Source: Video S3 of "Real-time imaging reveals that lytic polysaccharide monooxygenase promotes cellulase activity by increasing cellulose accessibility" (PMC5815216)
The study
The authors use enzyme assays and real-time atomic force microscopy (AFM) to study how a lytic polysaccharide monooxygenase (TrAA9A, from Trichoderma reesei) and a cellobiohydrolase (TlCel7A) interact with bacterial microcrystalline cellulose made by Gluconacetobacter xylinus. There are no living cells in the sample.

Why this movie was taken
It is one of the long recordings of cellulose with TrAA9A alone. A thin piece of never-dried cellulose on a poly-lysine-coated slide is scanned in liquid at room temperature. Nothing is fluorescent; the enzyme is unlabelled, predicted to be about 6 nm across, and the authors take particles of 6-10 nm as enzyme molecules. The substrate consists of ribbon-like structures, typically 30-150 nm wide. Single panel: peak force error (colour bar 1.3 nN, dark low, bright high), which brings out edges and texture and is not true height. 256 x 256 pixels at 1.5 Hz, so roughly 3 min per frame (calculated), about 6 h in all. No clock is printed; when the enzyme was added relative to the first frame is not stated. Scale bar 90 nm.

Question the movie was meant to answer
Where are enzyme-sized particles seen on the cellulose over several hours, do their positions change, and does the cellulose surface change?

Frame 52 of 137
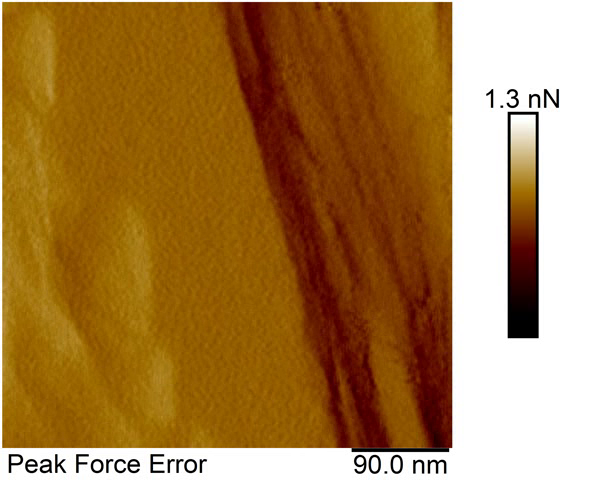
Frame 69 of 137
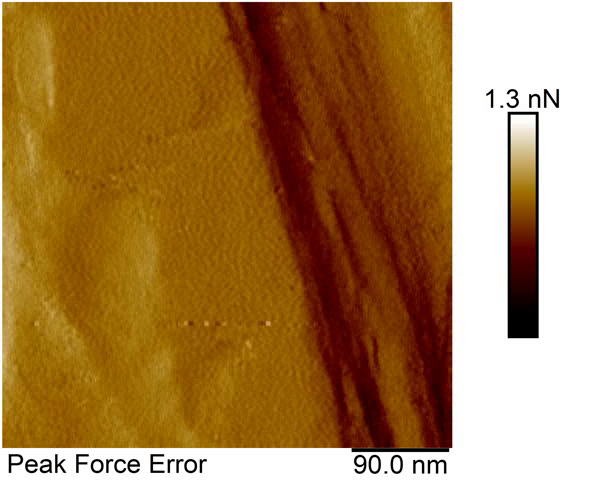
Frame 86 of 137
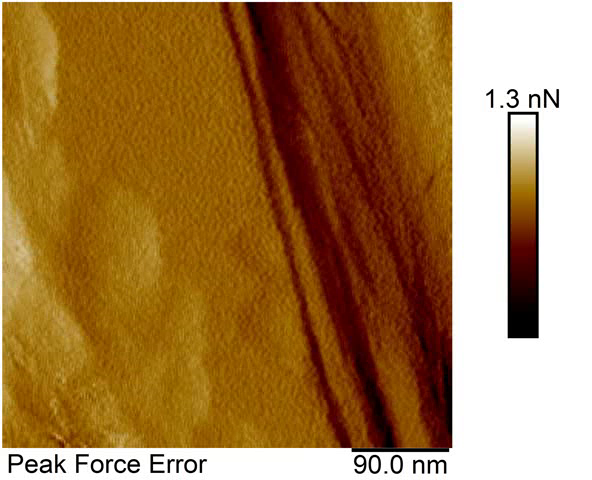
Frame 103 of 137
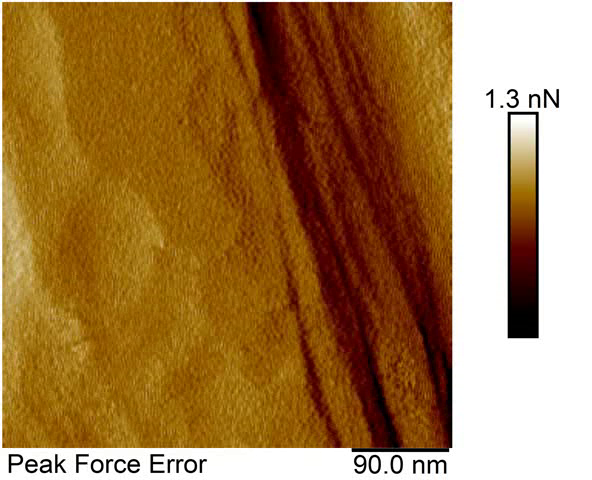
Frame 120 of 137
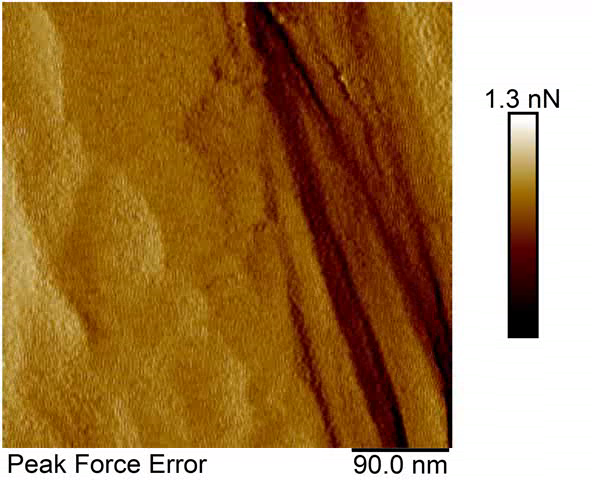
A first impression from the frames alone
A continuous marginal strand becomes demarcated along the edge and keeps widening at one end. Seen in frames: a thin pale strand appears between two lower channels by 52; its outer seam sharpens over the whole visible edge between about 82 and 86, and the lower part keeps widening through 103 to 137 (about 13 to 37 nm by the notes' measurements) while the upper part stays narrow. Inference: a weakly bonded fibril or fibril group parts like a wedge, or more of it is exposed as covering material clears. The rapid demarcation just after several packets were shed (74-82) suggests material over the seam may have been removed. Oxidative nicking is possible, but no cut is visible.

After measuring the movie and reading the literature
Edge strip on one cellulose ribbon widens unevenly
On one cellulose ribbon exposed to an oxidising enzyme, a narrow strip along one edge becomes outlined over about half an hour and widens into a shallow wedge (about 15 nm at one end, 40 nm at the other), but without a height image or an enzyme-free movie neither the nature of the strip nor its cause is known.

Two tests that the claim needs cannot be run: there is no height image of this strip and no movie without enzyme. What follows describes one edge of one ribbon (1 of 1 event; 0 of 3 other movies opened show it independently).

The margin does change. Between frames 79-81 and 89-91 a strip between an outer seam and the main ribbon face brightens in all five bands measured along the edge. The seam moves outward by 0.9 nm at the top and 8.3, 10.1, 12.9 and 13.8 nm further down; the start is well resolved in three of the five bands. The strip becomes a wedge, about 15 nm wide at the top and 35 nm at the bottom by frame 90, and 18 and 42 nm near frame 123.

The first reader's account needs correcting. At least half of the widening is complete by frame 92 in every band and it stops by about 123. The sharp full-length seam lasts only about frames 86-97, then fades in its upper and middle parts while faint loops move outward. A paler strip was already visible at the top in frame 4.

Several measurements count against a simple parting. The main face retreats 3-7 nm, but ribbon and substrate features drift the same way, which explains most of it. The strip later becomes brighter than background in one band, unlike a flat terrace. Background noise rises about 13-fold, and one of four sharpness checks rises in the same frames, so a tip change may have helped to reveal the strip. It would not explain movement at one end only, or unequal spacing.

I favour a marginal fibril parting sideways (about 50%) over a soft sheet spreading at the ribbon's foot (25%), a tip change (15%) or uncovering of a groove (10%). The cause is untested; tip pushing is a real possibility and the AFM methods do not state that reductant was present. Video S4 shows the same field: S3's first frames match its last at 0.96. S3 was therefore probably recorded after S4, on a ribbon already scanned for some time.

The paper does not describe this strip. It does report grooves widening, edges appearing and ribbons splitting. Fig. S2 could not be displayed. Partial detachment of side fibrils after LPMO treatment is known in nanocrystals. What remains new is a measured time course for one edge.

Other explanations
(a) Soft sheet of adsorbed protein or debris spreading at the ribbon foot, about 25%. FOR: faint curved margins move outward beside the seam at 98-137, soft blobs and tip-dragged streaks are common, the seam fades. AGAINST: the seam is straight and fibril-parallel at 86-97.
(b) Tip or feedback change as the main cause, about 15%. FOR: noise rises about 13-fold; the strip clears in all five bands together; top ribbon fissures sharpen 0.034 to 0.057 between 80 and 91. AGAINST: 3 of 4 sharpness checks show no step; a double tip predicts equal spacing, whereas spacing runs 15 to 40 nm; it does not explain 0.9 nm at the top against 13.8 nm at the bottom.
(c) Covering material removed from an existing groove, about 10% alone. FOR: two channels at the top already at frame 4. AGAINST: uncovering does not by itself move the seam outward; but in the two weakly resolved bands this cannot be ruled out.
(d) Drift or rigid shift alone: rejected, the seam moves against the shared motion. It explains most of the main-face motion.
(e) Enzymatic cutting seen directly: not supported, no cut is visible.

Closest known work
Nearest: PMC5815216 (source, opened): grooves deepen and widen, edges appear, ribbons split with TrAA9A; left as new is only the time course and uneven opening of one edge strip. PMC5638905 (opened, passages): real-time AFM study; fibrils partly detached from side walls of LPMO-treated nanocrystals, movable by the tip with unchanged anchor points, about 10-20% of 150 crystals; differs in substrate, enzyme and in giving no opening angle in the passages read. PMC4276861 (opened, passages): in situ AFM, LPMO thins fibrils from the side; degradation, not parting. PMC5223172 (opened, passages): LPMO-treated pulp fibres fibrillate after mechanical dispersion; ex situ. PMC6589874: search result only, not opened.

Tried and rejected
Two automatic trackers jumped to the inner channel before about frame 72; those widths are not used, so a claim of little earlier change is withdrawn. Phase correlation gave inconsistent shifts and was replaced by profile correlation and template matching. Main-face retreat as independent evidence of opening was dropped: it is mostly shared motion. A plain statement that nothing else sharpened was dropped: one of four checks did. S4 as a repeat was rejected: S3's first frames match S4's last at 0.96, fitted scale 0.575 against about 0.59 expected from the scale bars. Wrong orientations gave 0.49-0.75, so the 0.77 match to S4 frame 1 is no better than chance, while 0.96 is. Matching Fig. 2c panels to S3 frames was not done.

